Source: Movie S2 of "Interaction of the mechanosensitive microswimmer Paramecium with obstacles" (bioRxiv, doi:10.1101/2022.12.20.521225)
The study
The authors film Paramecium tetraurelia, a ciliated single-celled swimmer, in shallow PDMS elastomer pools decorated with cylindrical pillars. They track the cells automatically to measure how they swim around obstacles and how they respond to them.

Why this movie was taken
It is one of several example movies of individual swimming episodes, here in a square lattice of pillars (surface fraction 0.14). The strain is presumably wild-type stock 51; this is not stated for the movie itself. It is a single top view in dark field under red light (625 nm), with no fluorescent marker: cells and pillar edges look bright on a dark background. Pillars are about 285 µm across and as tall as the pool is deep (340 µm), so cells cannot pass over them. The magenta outline and line are not explained in the text; they are probably the tracking overlay (fitted ellipse and path). Filmed at 50 frames per second (20 ms apart), played back 2 times slower; the printed clock runs from 0.00 to 1.20 s. Camera pixel size 3.81 µm; no scale bar.

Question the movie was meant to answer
How do the path, orientation and swimming direction of a cell behave around a pillar?

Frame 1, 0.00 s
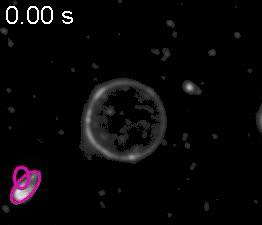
The system is a single Paramecium, a free-swimming cell driven by thousands of cilia whose coordinated beating normally carries it forward along a helical path at around a millimetre per second, spinning about once per second (PMC8208649). The same membrane senses touch. In earlier work on Paramecium, pressing the front end opens mechanosensitive calcium channels. The depolarization triggers voltage-gated calcium channels in the cilia, which reverse their beat so the cell backs up and turns (the avoiding reaction). Touching the rear instead opens potassium channels, hyperpolarizing the cell and speeding forward swimming. The pillar spans the pool's depth, so the cell must go around it or meet it. The experiment asks whether such contact evokes avoidance, or whether the cell slides or steers past by mechanics and hydrodynamics alone.

At the start, the cell is in open fluid and touching nothing: its nearer end lies roughly 235 µm from the pillar wall, more than one and a half body lengths for a body about 140 µm long. Its long axis slants broadly toward the pillar, so forward swimming with that end leading would bring it close. One frame cannot show which end is anterior, whether the cilia are driving it forward, or its membrane state. The small second loop beside it is probably a tracking overlay, not a second cell.

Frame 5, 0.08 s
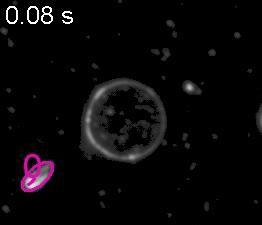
The Paramecium is swimming forward toward the pillar, with no sign of an avoiding reaction. Its body advances about 60 µm in 0.08 s, roughly 0.75 mm/s on the pillar-width scale, without a pause or backward step. It travels nearly along its long axis with the dimmer end leading. That end is therefore probably the anterior, which the first frame could not show, and the ciliary power strokes are probably directed rearward, as expected when ciliary calcium is low.

The long axis also swings by about 7° toward the pillar. With the leading end still about 175 µm from the wall, contact cannot have caused this. The likeliest source is the body's wobble as it spins along its helical path, though a spontaneous gentle turn would look the same over so short a time. If it held this heading, the cell would meet the pillar off-centre, at an oblique angle.

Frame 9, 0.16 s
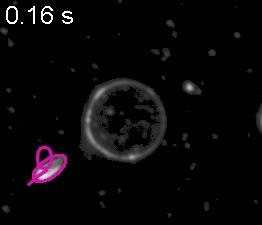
The Paramecium keeps swimming forward, so its cilia are probably still beating toward the rear without a calcium-triggered reversal. Over 0.08 s the body advances roughly 50 µm, about 0.65 mm/s, slightly below the earlier pace. It moves in every frame, without a stop or backward step, and the same end leads, which strengthens the view that this end is anterior.

The body axis turns about another 8° in the same sense, at much the same rate as before, and on average points a few degrees to one side of the direction of travel. In other work, Paramecium swims with its body tilted to its path as it spins along a helix, which would fit, but too little of a cycle is visible to confirm it.

The leading end is now about 120 µm from the wall, so contact cannot yet have stimulated the anterior channels, and the cell neither stops nor veers away. This course now aims nearer the pillar's centre than the off-centre encounter I projected earlier.

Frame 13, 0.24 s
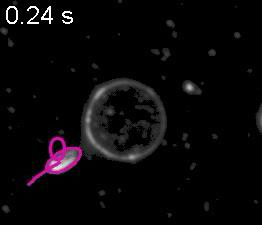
The Paramecium is still swimming forward and closing on the pillar, so its cilia are probably still beating rearward in the low-calcium state. The body advances about 60 µm in 0.08 s, roughly 0.75 mm/s. It moves forward in every frame with the same end leading, and shows no slowing that might suggest the nearby wall is braking it hydrodynamically.

The long axis swings only about 4° more in the same sense and now lies nearly along the path, which itself bends slightly. Part of a helical turn would produce this, though weak steering by the wall cannot be excluded at this range.

The course now points almost at the pillar's centre, so the anterior would meet the wall nearly head-on. The tip is about 60 µm from the bright rim, well beyond the roughly 10 µm reach of Paramecium cilia, even allowing for the faint glow beside the rim. The anterior has therefore not yet touched, and no avoiding reaction has begun.

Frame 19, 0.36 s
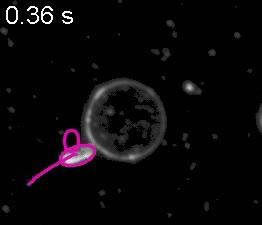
The Paramecium has very probably met the pillar, and its forward swimming is strongly checked without being reversed. It keeps about 0.75 mm/s until roughly 0.30 s, then drops to about 0.2 mm/s by 0.34 s as its anterior stops about 10 µm from the bright rim, roughly a cilium's length away.

The anterior meets the wall almost head-on, within about 10° of perpendicular, then slips about 20 µm sideways along it while the long axis turns about 10° toward the tangent. Rearward-beating cilia still pushing against a blocked front would produce this pivot, though the helical swing could add to it.

Touch at this end could open the anterior mechanosensitive calcium channels, but the body has not backed up about 0.05 s after apparent contact. Mechanical obstruction explains the slowing most simply. A weak depolarization reducing ciliary thrust, or the start of an avoiding reaction, would look similar, and membrane voltage is not visible here.

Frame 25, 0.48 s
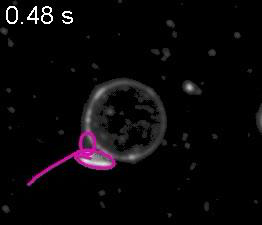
The Paramecium is sliding off around the pillar and has regained forward speed, with no backing up. Its body is nearly stalled at first, about 0.1 mm/s, then speeds up to about 0.7-0.8 mm/s by 0.46-0.48 s, its pace before contact. Over 0.12 s it advances about 60 µm with the same end leading.

The long axis turns steadily by about 30°, starting while the cell is slow, until the anterior runs nearly parallel to the wall beside it and the body lies close alongside. Rearward-beating cilia probably still push the cell while the wall blocks its inward motion, so the body pivots and slips tangentially.

With forward swimming restored roughly 0.16-0.18 s after apparent contact, the start of a full avoiding reaction, which I left open, now looks unlikely: any anterior calcium response was probably too weak to reverse the cilia. A small depolarization that briefly cut thrust remains possible, since weak stimulation can turn a Paramecium without backing it up (PMC9946239).

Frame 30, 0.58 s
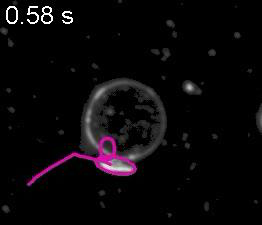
The Paramecium is swimming past the pillar at full forward speed, so contact has redirected it without triggering a visible avoiding reaction. It advances about 80 µm in 0.10 s, roughly 0.8 mm/s, with the same end leading in every frame. That is at or slightly above its pace before contact, so any drop in ciliary thrust at the wall has been brief, and the cilia are probably beating rearward throughout. A delayed reversal now looks less likely, about 0.27 s after apparent contact: in the authors' own example of a delayed avoiding reaction, the reversal comes 0.16 s after collision.

The pivot has ended: the long axis wavers by only a few degrees, close to the limit of measurement. The body's mid-flank lies against or just beside the wall, where friction or hydrodynamic drag does not measurably slow it. As the pillar curves away, the anterior has opened a gap of about 35-40 µm from it and does not turn to follow. The path stays nearly straight and runs along the body axis to within about 2°, so the cell glides past rather than being pushed sideways.

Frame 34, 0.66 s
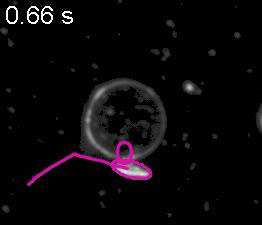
The Paramecium is leaving the pillar under steady forward swimming, without following its curve. It covers about 60 µm in 0.08 s, roughly 0.75 mm/s, in fairly even steps with the same end leading, so its cilia are probably still beating rearward. The anterior is now about 75 µm from the wall, roughly double the earlier gap, and the front half of the flank has separated. The place of closest approach has slid back from mid-body to the rear half, which still lies against or just beside the wall, while the rear tip is about 20 µm away.

The long axis tilts perhaps 5° farther from the pillar and now lies almost along the path. Helical wobble or a slight hydrodynamic push on the rear could do this, but the change is barely above measurement error.

If the rear brushes the wall, its potassium channels could hyperpolarize the cell and quicken the beat, yet no speed-up appears. Nor does the wall hold the cell by adhesion or hydrodynamic attraction strong enough to bend its path around the pillar. This fits a mainly mechanical deflection.

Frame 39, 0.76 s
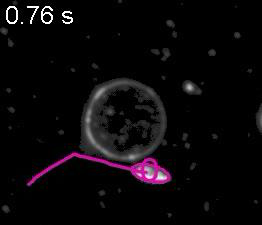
The Paramecium has now cleared the pillar and is swimming freely forward, so the encounter ends as a deflection without a visible avoiding reaction. It advances about 75 µm in 0.10 s, roughly 0.75 mm/s, in fairly even steps with the same end leading. Its rear flank comes off the wall at about 0.70 s, and its nearest part is now about 25 µm away, beyond ciliary reach, so any touch there has probably ended. Neither a burst of speed nor a reversal follows, and the cilia are probably still beating rearward at their earlier pace.

The path stays nearly straight while the pillar curves away, and the anterior gap widens to roughly 120 µm. The long axis barely turns and points only about 3° farther outward than the direction of travel. An offset this small cannot separate helical wobble from a fading hydrodynamic push by the wall.

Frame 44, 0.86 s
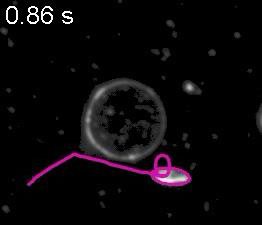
The Paramecium is swimming freely away from the pillar, and its cilia are probably still beating rearward at an unchanged pace. It covers about 75 µm in 0.10 s, roughly 0.75 mm/s, in nearly even steps with the same end leading. Its rear is now about 70-75 µm from the wall, so direct touch is over, and no avoiding reaction has appeared about 0.55 s after apparent contact.

The long axis swings back about 7° toward the pillar side and now lies within a few degrees of the direction of travel, while the path flattens slightly the same way. A lasting outward push from the wall would not turn the cell this way. This favours helical wobble, in which the body tilts to one side and then the other as it spins, but a full cycle is not visible and a gentle spontaneous turn could look alike. Hydrodynamic attraction is another possibility, though the gap keeps widening and any such pull must be weak.

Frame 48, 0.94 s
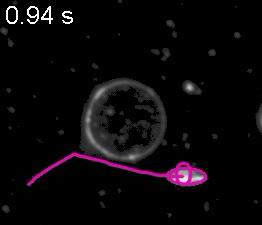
The Paramecium swims on freely at constant speed, so its cilia are probably still beating rearward and no delayed calcium-driven reversal has interrupted them. It advances about 60 µm in 0.08 s, roughly 0.75 mm/s, in nearly equal steps with the same end leading. Its rear is now about 110 µm from the wall.

What changes is its heading. The long axis swings about another 6° toward the pillar side, and the path flattens the same way, leaving body and path aligned to within about 5°. The turn continues while the pillar recedes, which argues further against wall attraction, since hydrodynamic pull should weaken with distance.

A slow phase of the helical path remains the likeliest cause. In other work *Paramecium tetraurelia* takes about 1.0 s per helical turn, its axis swinging about 13° to either side (PMC9946239), so these frames would catch only part of a cycle. A slight, spontaneous asymmetry in ciliary beating could bend the path equally well.

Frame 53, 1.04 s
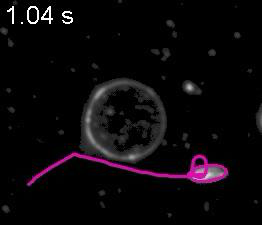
The Paramecium keeps swimming freely while its course bends gently back toward the pillar side, so its cilia are probably still beating rearward with no calcium-driven reversal. It advances about 80 µm in 0.10 s, roughly 0.8 mm/s, with the same end leading, and its rear is now about 165 µm from the wall.

The long axis swings about another 7° in the same sense, and the path, almost flat before, begins to curve the same way. This bending over a body length from the pillar weakens wall attraction further. The bright material along the flank away from the pillar, which earlier reached nearly to the front, now lies mainly in the rear half. That would fit spinning about the long axis, expected during helical swimming, although the tracking overlay hides part of the body. Helical motion therefore remains the likeliest cause, but without a completed cycle a gentle spontaneous turn from uneven ciliary beating cannot be excluded.

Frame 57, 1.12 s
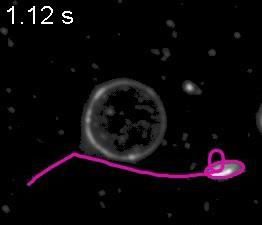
The *Paramecium* continues forward in open fluid while its course curves further toward the pillar side, so its cilia are probably still beating rearward and only the direction of their net thrust is changing. It advances about 60 µm in 0.08 s, roughly 0.75-0.8 mm/s, with the same end leading. No reversal has appeared about 0.8 s after apparent contact, and its rear is now about 210 µm from the wall.

The long axis turns only 3-5° more, and the path has bent to match it, leaving the two nearly aligned. The bright band inside the cell now runs from the rear flank obliquely toward mid-body, which modestly supports spinning about the long axis, though lighting could contribute. Helical swimming remains the best explanation, but a gentle spontaneous turn still fits. The neighbouring pillar, probably 135-155 µm from the anterior, is too far for touch; weak hydrodynamic steering by it seems unlikely.

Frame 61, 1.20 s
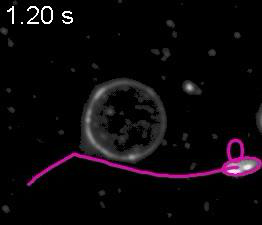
The *Paramecium* ends the episode still swimming freely forward on a gently curving course, so its cilia are probably still beating rearward about 0.9 s after apparent contact. It advances about 65 µm in 0.08 s, roughly 0.8 mm/s, with the same end leading. Its long axis turns only another 2°, within measurement error, so the swing has levelled off. The bright band inside the body separates into rear and forward patches, again suggesting rotation about the long axis, though the overlay hides part of the cell.

Across the whole path, the pillar deflects the cell by roughly 45°, with a brief stall but no visible backing. The cell then swings back by about 26° in open fluid over roughly half a second and stops turning. In size and pace this is half a cycle of the published helix, about 13° to either side with a period near 1.0 s (PMC9946239), so helical swimming is now the best-supported cause, although half a cycle cannot exclude a spontaneous turn. The encounter supports a mainly mechanical deflection, without excluding a small calcium depolarization. The next pillar is perhaps 80-100 µm from the anterior, and the movie does not show whether they touch.

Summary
*Paramecium* swims by coordinated ciliary beating and, in earlier work, reverses that beat when a strong enough touch at the front lets calcium into the cilia. Here one cell swims forward at about 0.7-0.75 mm/s toward a pillar, with the same end leading (0.00-0.30 s). Its anterior very probably meets the wall nearly head-on at 0.30-0.32 s. Forward speed falls to 0.1-0.2 mm/s, and the body slips sideways and pivots toward the tangent, probably because the cilia keep pushing a blocked front. The cell regains full speed by 0.44-0.48 s without visibly backing up. It passes with its flank against or just beside the wall, at 0.75-0.8 mm/s, and comes off at about 0.70 s as the pillar curves away and the path stays nearly straight. In open fluid its axis swings back toward the pillar side by about 26° (0.76-1.20 s), probably half a turn of its helical swimming. Membrane voltage, calcium and individual cilia are not visible.

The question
The movie answers this clearly for one encounter. The path is nearly straight or gently bent on approach (0.00-0.30 s), kinks sharply at the pillar (about 0.30-0.44 s), and leaves deflected by roughly 45° (0.48-0.76 s). Orientation follows: the long axis pivots from nearly head-on to nearly parallel to the wall, by about 40° between 0.30 and 0.48 s. Swimming remains forward, with a brief stall and no visible backing. The cell does not follow the pillar's curve (0.66 s). The authors list this movie as a typical scattering event. In their two companion movies of obstacle-triggered avoiding reactions, a similar stall at the pillar is followed by backward motion and a much larger turn, which never happens here. On mechanism the movie answers only partly: mechanical deflection fits best, but a small calcium depolarization during the stall cannot be excluded. One cell cannot show how typical this is.

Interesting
1. Near head-on contact produces no visible reversal, although in the companion movies near head-on contact does. The touch may be too weak to reach the ciliary calcium threshold, or a small depolarization may only have cut thrust; weak stimulation can turn a cell without backing (PMC9946239). I am confident there was no sustained backing, but unsure of the cause. Calcium imaging, or pawn mutants lacking ciliary calcium currents, would help: a mechanical stall should persist in pawn cells.

2. The flank passes close to the wall without lasting slowing or capture. Hydrodynamic attraction may be too weak to bend the path around this curvature. I am moderately sure. Varying pillar radius and tracking departure angles would test it.

3. After leaving the wall the axis swings back by about 26° in roughly half a second and then levels off, while bright material inside the body shifts. This matches half a cycle of the helix measured in free-swimming *P. tetraurelia* (period about 1.0 s, about 13° to either side; PMC9946239). My confidence is moderate, because only half a cycle is seen and lighting or the overlay could affect the bright material. Longer three-dimensional tracks, with comparison to cells that met no pillar, would separate helical motion from a contact after-effect.

